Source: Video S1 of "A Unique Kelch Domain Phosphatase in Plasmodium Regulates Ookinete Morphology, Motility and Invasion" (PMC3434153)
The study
The authors delete the ppkl gene in P. berghei, a malaria parasite of rodents, and compare mutant with wild-type parasites through blood, sexual and mosquito stages. The ookinete is the stage that forms from the fertilised zygote and has to cross the mosquito midgut wall.

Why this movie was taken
It is the wild-type recording in the motility assay; a separate video shows the mutant. Ookinetes cultured in vitro were collected 24 h after gametocyte activation, mixed 1:1 with Matrigel (a gel), sealed under a coverslip and kept 1-2 h at 21°C before imaging on a Leica M205 FA stereomicroscope. One greyscale panel that looks like transmitted light; no coloured marker is shown. The caption says mature ookinetes are filmed, but nothing in the frames is labelled and the paper does not identify the other objects in the field. Frames every 20 s for 20 min (61 frames). No clock or scale bar is visible in the frames seen.

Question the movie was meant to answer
Do wild-type ookinetes change position or shape in the gel over 20 min, and if so, how and how fast?

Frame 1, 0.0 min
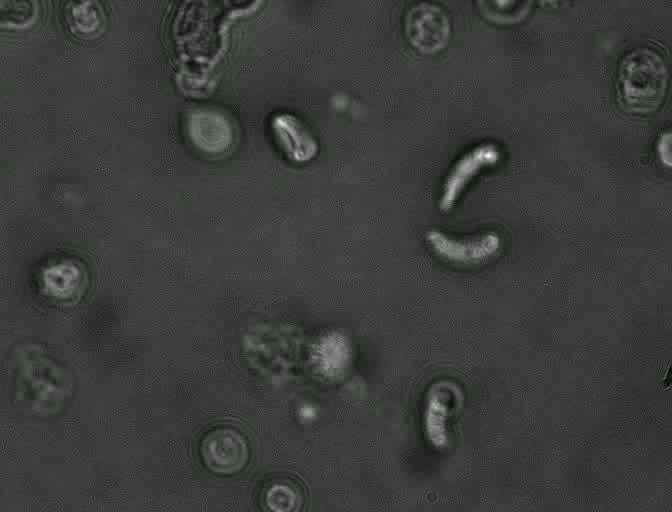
The crescent-shaped cells are most likely mature ookinetes, the motile stage of *P. berghei* that has transformed from a round zygote. From other work, their curvature and polarity depend on an inner membrane complex and subpellicular microtubules that extend back from the apical end. Short actin filaments and myosin A work beneath the plasma membrane: the motor, anchored in the inner membrane complex, drives actin-coupled adhesins such as CTRP rearward, and the cell glides forward without cilia or crawling protrusions. In the mosquito this carries the parasite through the midgut wall; here Matrigel supplies the three-dimensional substrate to grip. The wild type sets the baseline against which loss of PPKL can be judged.

Two elongated, bowed cells lie close together near the middle of the field, and a third, further off, has a curved body with a ring-like hook at one end. That hook could be the cell bending out of the focal plane or a rounded body attached to it. The rounder cells are probably blood cells and unfertilised or untransformed parasites, useful as stationary references if the gel holds them. The crescents have therefore acquired ookinete shape, but one frame cannot show whether they are gliding, or which end leads.

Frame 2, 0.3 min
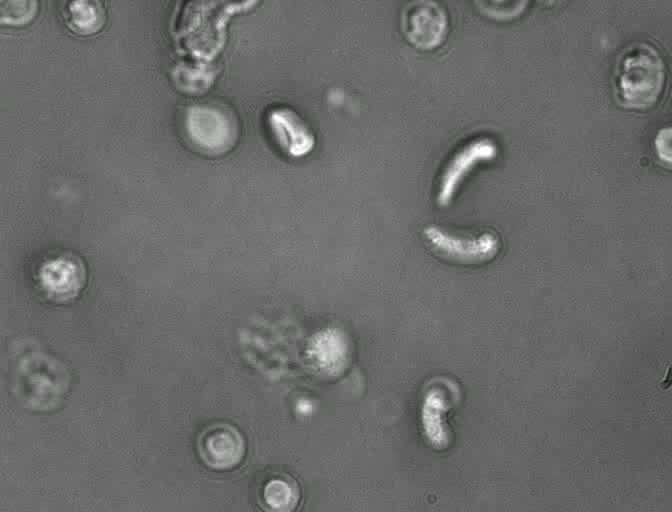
No gliding is resolved in this first 20 s. The two neighbouring ookinetes keep their curvature and their spacing, and their slight shift is shared by the round cells, so the whole field drifted and neither parasite clearly propelled itself. In other work wild-type ookinetes in Matrigel glide at several micrometres per minute, which over 20 s would be roughly a tenth of a body length or more. These two may be pausing or only weakly engaged with the gel; one interval cannot tell a pause from immobility.

The third, hooked cell is the only candidate for activity. Its lower end does not quite follow the shared drift, and the dark gap inside its hook has largely closed, as if the body had flexed or rolled slightly. The overall brightening and a possible focus change could produce much of that, so it remains provisional. The ring still cannot be assigned to the parasite's own bent end or to an attached body.

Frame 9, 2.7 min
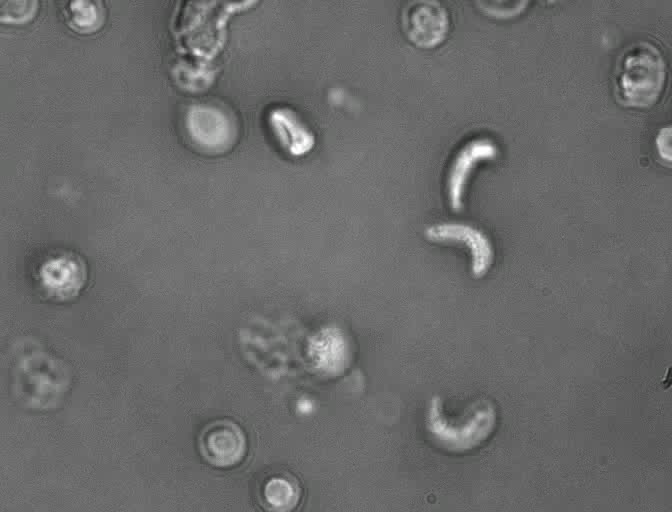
At least two of the three ookinetes are now moving actively, because the round cells hold still in the gel while these parasites turn. The formerly hooked ookinete advances its lower end around a tight arc as the ring at its other end shrinks steadily and disappears by 2.0 min. This supports slow gliding along a curved, probably helical path, although rolling in place could account for some of the change. It also corrects my earlier doubt: the ring was most likely the parasite's own out-of-focus end, not an attached body.

The lower of the two neighbours makes little forward progress, but its bow appears to straighten and then reverses, mostly between 1.3 and 2.3 min, while its narrower tip stays nearly fixed. A stiff crescent rolling about its long axis would look like this, though active bending remains possible. Rearward motor force applied obliquely could drive such rotation. The upper neighbour only swings its lower tip slightly, so activity differs among these parasites.

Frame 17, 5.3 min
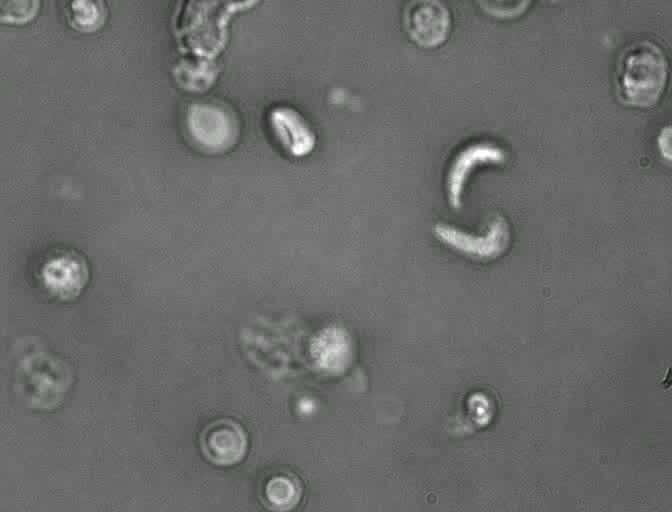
The ookinetes are turning through the gel in three dimensions, so their flat outlines mislead. The lower neighbour's broad end blurs and foreshortens between 3.7 and 4.3 min, then reappears on the opposite side by 5.0 min while its narrow tip barely moves. Rolling of a rigid bent body explains this better than active bending. The end passed over as a bright compact knob at 1.3-2.0 min and returns as a diffuse blur, as if on the other side of focus, so the two reversals probably make one full turn in the same direction. In other work ookinetes travel left-handed helices through Matrigel, attributed mainly to their own twisted shape, set by the cytoskeleton (PMC4286792). This one rotates with little advance, perhaps because its grip is weak.

The third ookinete has not rounded up. It foreshortens into a bright ring with a faint tail, as expected for a crescent seen nearly end-on. The tail tip has drawn in toward the ring by about 0.4 body length since 2.7 min while the ring holds its place, so the cell is probably gliding into depth, although pivoting in place would look similar and focus alone cannot say whether it points up or down. The upper neighbour only deepens its apparent bow slightly, possibly a small roll.

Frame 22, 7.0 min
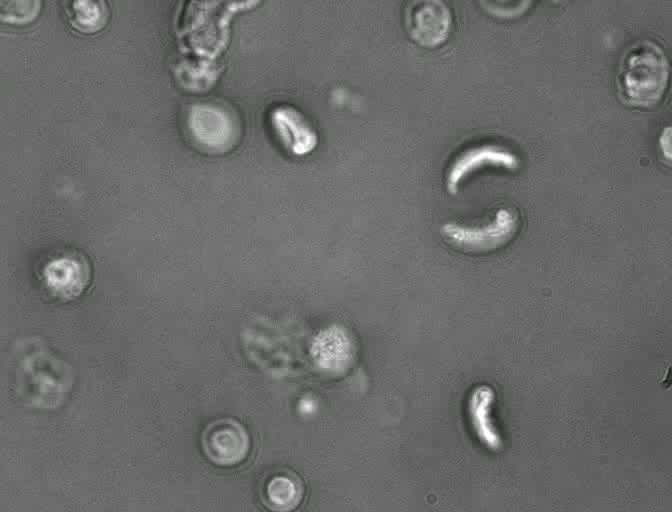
The upper neighbour now gives the clearest sign of gliding so far: its lower tip withdraws while its opposite tip advances steadily along the same arc, with the crescent preserved. That is what rearward adhesin transport along a stiff, curved body would produce, and the advancing tip is probably apical. It covers roughly a fifth of a body length in 1.7 min; assuming a 10-12 µm ookinete, that is only 1-2 µm/min, slow compared with other reports.

The third ookinete leaves its end-on pose. Its faint tail fades by 6.0 min, then a bright end emerges beside the ring and lengthens into an in-focus crescent by 7.0 min. The body may be threading through the bend like a corkscrew, although its upper end stays near the ring, so pivoting remains possible.

The lower neighbour keeps its bow on the same side, so its rolling has slowed. Its broad end sharpens into a small knob, probably tilting through the focal plane, and the cell shifts slightly toward that end.

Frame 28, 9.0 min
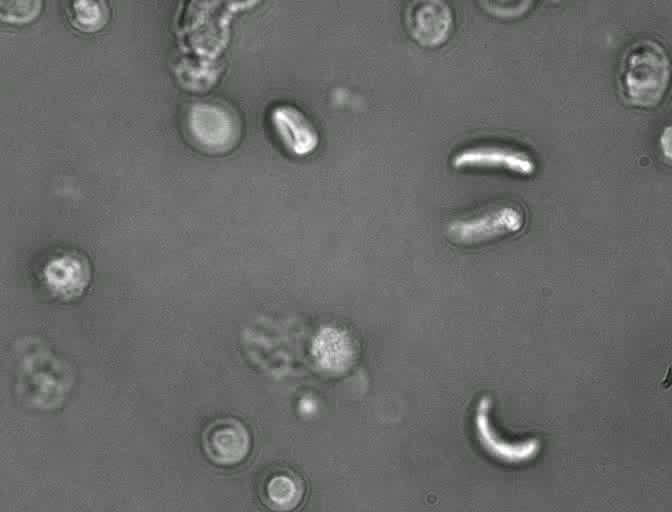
The third ookinete now behaves as a glider, not simply a pivoting cell. Its lower end advances and turns smoothly from 7.7 min onward, while its upper end loses its ring, sharpens into a narrow tip and withdraws a little along the body's own arc. This favours a stiff crescent threading a helical path as rearward adhesin transport drives it, with the leading end probably apical. That tip covers roughly 0.4-0.5 body length in 2 min, about 2-3 µm/min for a 10-12 µm cell. This is an upper bound, because the body is also tilting into the focal plane, which exposes its full length and curvature.

The upper neighbour's leading tip advances mostly before 8.0 min. Its trailing tip then keeps following the arc and its bow flattens, so gliding is combined with rolling. The lower neighbour also loses its bow by 9.0 min as its narrow end blurs and its knob edges forward, which suggests its rolling has resumed. The round cells stay put, so each parasite moves itself.

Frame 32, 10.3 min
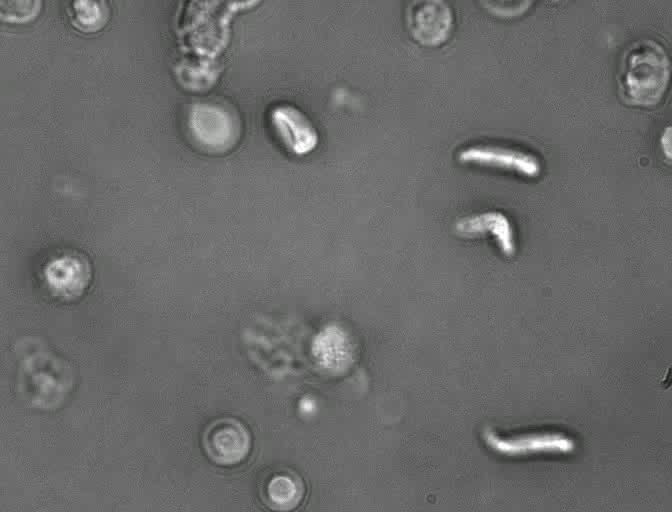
The third ookinete is now gliding unambiguously: its leading tip advances about a third of a body length while its trailing tip withdraws by a similar amount, so tilting alone cannot explain the displacement. That is about 3 µm/min for a 10-12 µm cell. The bend stays nearly fixed in the gel and ends up near the rear as the body threads past it, consistent with adhesins holding the gel while the motor carries them rearward. The front straightens and the outline becomes faintly S-shaped, which a rigid flat crescent cannot produce. My earlier stiff-crescent picture was therefore too simple: the body is probably helical, as electron microscopy of other *P. berghei* ookinetes shows (PMC4286792), or it flexes.

The lower neighbour's front swings over again and reverses the bow: its bright knob opens into a narrow tip, mostly from 9.3 to 10.0 min, turning sharply from the blurred rear. The same sequence of bright knob, then bent-down front, occurred at 1.3-2.3 min, so this is probably the next turn of one slow rotation, about 8 min per turn, with the knob being the leading end pointing in depth. The rear follows only slightly, so rotation still exceeds net gliding.

The upper neighbour inches lengthwise by roughly a tenth of its length as its bow flattens.

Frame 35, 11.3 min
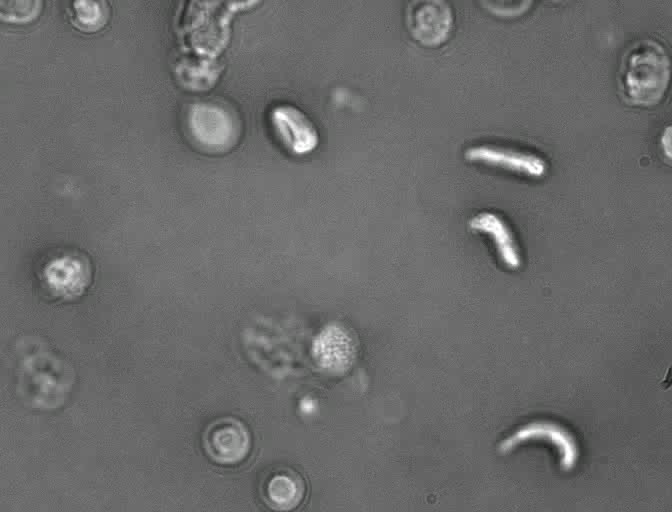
The third ookinete keeps gliding at about the same pace while its bow flips to the other side, as expected of a curved cell corkscrewing through the gel. Its leading and trailing tips each move about a quarter of a body length, roughly 2.5-3 µm/min for a 10-12 µm cell. The front begins to turn as the rear hook disappears by 10.7 min, and the single arch then deepens. Adhesin transport along a twisted body probably couples advance to rotation: in other work, ookinetes lacking the alveolin IMC1h lose this shape and glide without helical turns (PMC4286792, PMC3402405). Active flexing could contribute, since one focal plane cannot separate it from rolling.

The lower neighbour has moved from reorienting to gliding: its front arm lengthens while its rear withdraws steadily toward a bend that stays nearly fixed in the gel. The body appears to follow the path set by its front, as the third cell did, at perhaps 1.5-2 µm/min.

The upper neighbour creeps less than a tenth of its length and loses its remaining bow, probably rolling edge-on. The round cells remain still, so gel flow cannot explain these movements.

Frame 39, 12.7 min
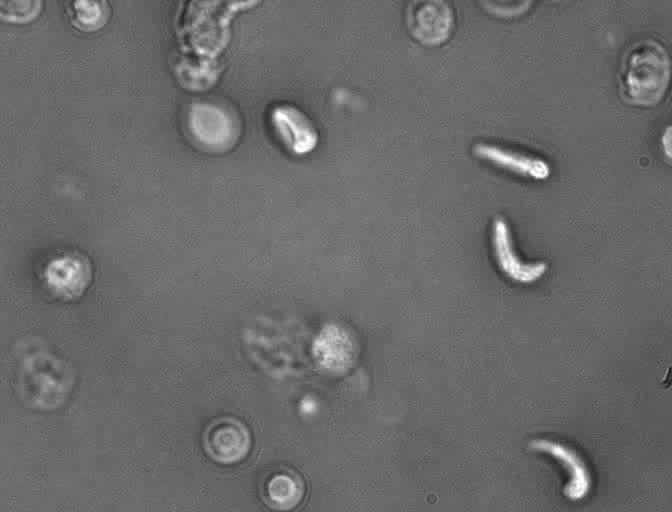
The lower neighbour is now fully gliding and repeats the third ookinete's sequence. Its rear slides out of its old bend, the body is nearly straight by 12.0 min, and the front then turns the other way, reversing the bow. The rear withdraws about 0.3 of a body length and the front advances somewhat more, roughly 2-3 µm/min for a 10-12 µm cell. Seeing the same sequence in two parasites strengthens the corkscrew interpretation: rearward adhesin transport probably advances and rotates a curved body together, although active bending at the front could help steer it.

The third ookinete continues at about 2-2.5 µm/min. Its rear flattens as it follows the arch, while its leading end curls inward by 12.7 min, probably starting another turn.

The upper neighbour creeps less than a tenth of its length toward the end where a bright ring sharpens. That end probably points partly into depth, as the lower neighbour's knob did before it reoriented, so its flat displacement may underestimate its motion. The round cells remain still.

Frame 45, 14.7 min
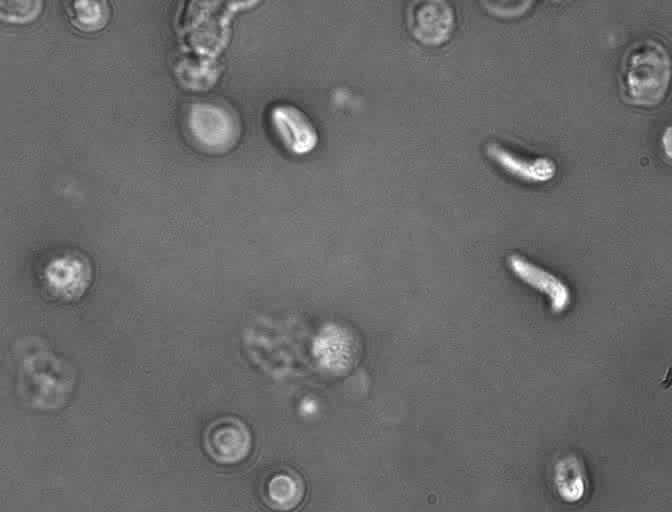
The third ookinete is probably gliding round a bend that runs through depth. Its rear tip keeps drawing in along the arch while the turning point, a bright granular ball from 13.0 min, holds nearly the same position. A second, blurred granular arm then grows back from that point alongside the shrinking rear, closing a ring with a bright end by 14.7 min. That arm is probably the front, already past the bend. The pose nearly repeats the end-on view around 5.3 min, as a helical path would, though pivoting could contribute. Its stalled flat displacement therefore need not mean the motor has stopped.

The lower neighbour starts another turn. Its rear advances about 0.4-0.5 body length, roughly 2-3 µm/min for a 10-12 µm cell. Its front swings round, its tip brightening at 13.7-14.0 min as if pointing in depth, then hooks the opposite way by 14.7 min, leaving a faint S. This supports advance coupled to rotation over planar bending, although front flexing could still steer.

The upper neighbour creeps 0.1-0.2 body length toward its ringed end and regains a bow, probably rolling out of its edge-on pose. The round cells stay fixed.

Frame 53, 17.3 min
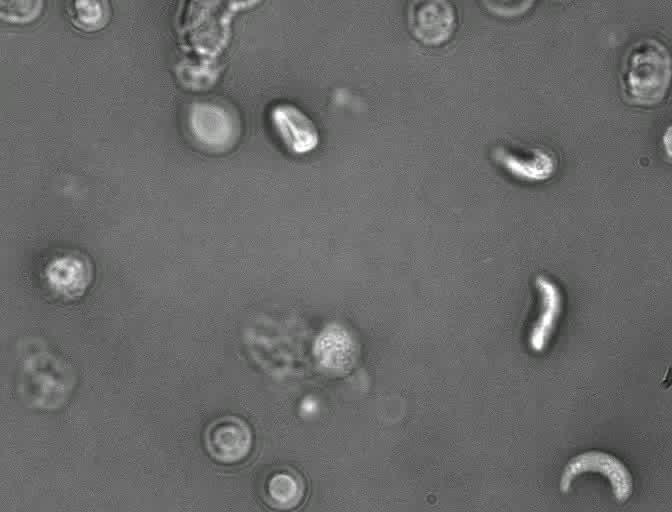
The third ookinete completes its turn through depth and comes back into the focal plane as a full granular crescent, so the compact ring was not rounding up. The blurred arm sharpens into the leading end, while the bright rear lies at the old turning point. The two ends have exchanged places since 13.0 min, which threading round a bend explains better than pivoting. From 15.7 to 17.0 min the leading end sweeps rather more than half a body length round a tight arc, partly by tilting into focus, so that sweep gives no reliable speed. The rear starts to follow along the arc only after about 16.3 min, by roughly a fifth of a body length.

The lower neighbour supplies the clearest translation, but in a surge. Its rear hardly moves from 15.0 to 16.3 min while its front keeps turning. The body then slides past the bend, gaining about a quarter of a body length between 16.7 and 17.3 min, roughly 3.5-4 µm/min for a 10-12 µm cell; over the whole interval the average is about 2 µm/min. The bow flattens, as at 12.0 min. The repeated cycle fits rearward adhesin transport coupled to corkscrew rotation.

The upper neighbour's rear creeps forward about a tenth of its length as its outline shortens and its bow deepens, probably by tilting into depth. The round cells remain fixed.

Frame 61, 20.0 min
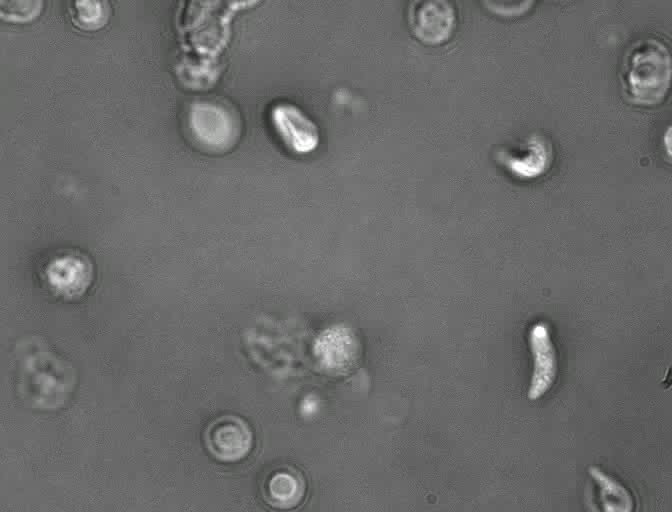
The lower neighbour completes another gliding cycle. Both tips advance by about 0.6 body length, but unevenly: until 18.0 min its rear slides at roughly 4 µm/min for a 10-12 µm cell, then at about half that speed as its front turns. The turn reverses the bow by 18.3 min; the body then slides past a bend nearly fixed in the gel, straightens by 19.7 min and begins bowing the original way. The granular front sharpens while the rear tip brightens, so the cell is also tilting. This again fits rearward adhesin transport coupled to corkscrew rotation, although one focal plane cannot exclude flexing.

The third ookinete keeps gliding: its rear follows the arc, faster before 18.3 min, as its front leaves the field, so its final speed and shape are uncertain.

The upper neighbour's ringed end opens into an upturned arm while its rear barely moves. Reorientation probably exceeds translation, as when the lower neighbour's knob opened.

Over 20 min, these wild-type parasites changed position and apparent shape against stationary round cells, two gliding at about 2-3 µm/min with a faster surge, and one mostly creeping after an early glide.

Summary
The crescents, most likely ookinetes, move themselves through the gel. From other work, myosin A anchored in the inner membrane complex drives actin-linked adhesins such as CTRP rearward, while the cytoskeleton under the membrane maintains a twisted shape that makes the path helical (PMC4286792). Nothing here labels this machinery; the movie shows only its likely output.

Until about 5 min the parasites mainly turned or rolled. The third ookinete passed through an end-on pose at 5.3 min, glided clearly from 9 to 12.7 min, rounded a second bend in depth near 14.7 min with its front emerging first, and partly left the field by 20.0 min. The lower neighbour rotated almost in place until about 10 min, then glided to the end, its bow reversing repeatedly. The upper neighbour slid along its arc from 5.3 to about 8 min, then mostly crept and reoriented. These sequences fit advance coupled to corkscrew rotation, although one focal plane cannot exclude active flexing.

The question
Yes for position. After a small early shift of the whole field, the round cells stay nearly put, while the third ookinete and lower neighbour end roughly two and one and a half body lengths from their starts, and the upper neighbour less than one (compare 0.0, 10.3 and 20.0 min). During active gliding, speed is about 2-3 µm/min, with a surge near 4 µm/min in the lower neighbour at 16.7-18.0 min, assuming a 10-12 µm cell because no scale bar is visible. Averages over the movie are lower. Published wild-type speeds in Matrigel are higher, about 6-10 µm/min (PMC4286792, PMC3402405); flat tracking misses motion in depth, and gel or temperature may differ.

For shape the answer is partial: outlines change greatly (5.3, 10.3, 12.7 min), but rolling, tilting and bending overlap. In the companion mutant recording, the one clearly separate ookinete keeps its outline and moves only with its neighbours for 20 min. That fits a motility defect, but so few cells cannot define the range in either strain or say how PPKL acts.

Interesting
1. The lower neighbour rotated before it advanced: its front swung over at 1.3-2.3 min and again at 9-10 min, about 8 min per turn. Once gliding, it turned in about 5-6 min and advanced about one body length per turn. Published helices have a similar pitch, about 13 µm, but take about 1.6 min (PMC4286792). Rotation may need less grip than translation, or the cell may have been searching for an exit. Moderately sure of the sequence, unsure of the cause. Test with fast 3D imaging, varied gel density and CTRP mutants.

2. Bends stayed nearly fixed in the gel while the body passed through (third cell near 10.3 and 14.7 min, lower neighbour from 11.3 min). The gel may form a channel that guides the rear, or adhesion sites may persist there. Fairly sure of the pattern. Test with beads in the gel, traction mapping and labelled adhesins.

3. All three parasites ended displaced toward the same side of the field. This is probably chance, since ookinete tracks in Matrigel showed no preferred direction in other work (PMC4286792); gel alignment or a chemical gradient remains possible, and flow is unlikely because the round cells barely moved. Low confidence with three cells. Test by tracking many ookinetes, rotating the chamber and imposing defined gradients.

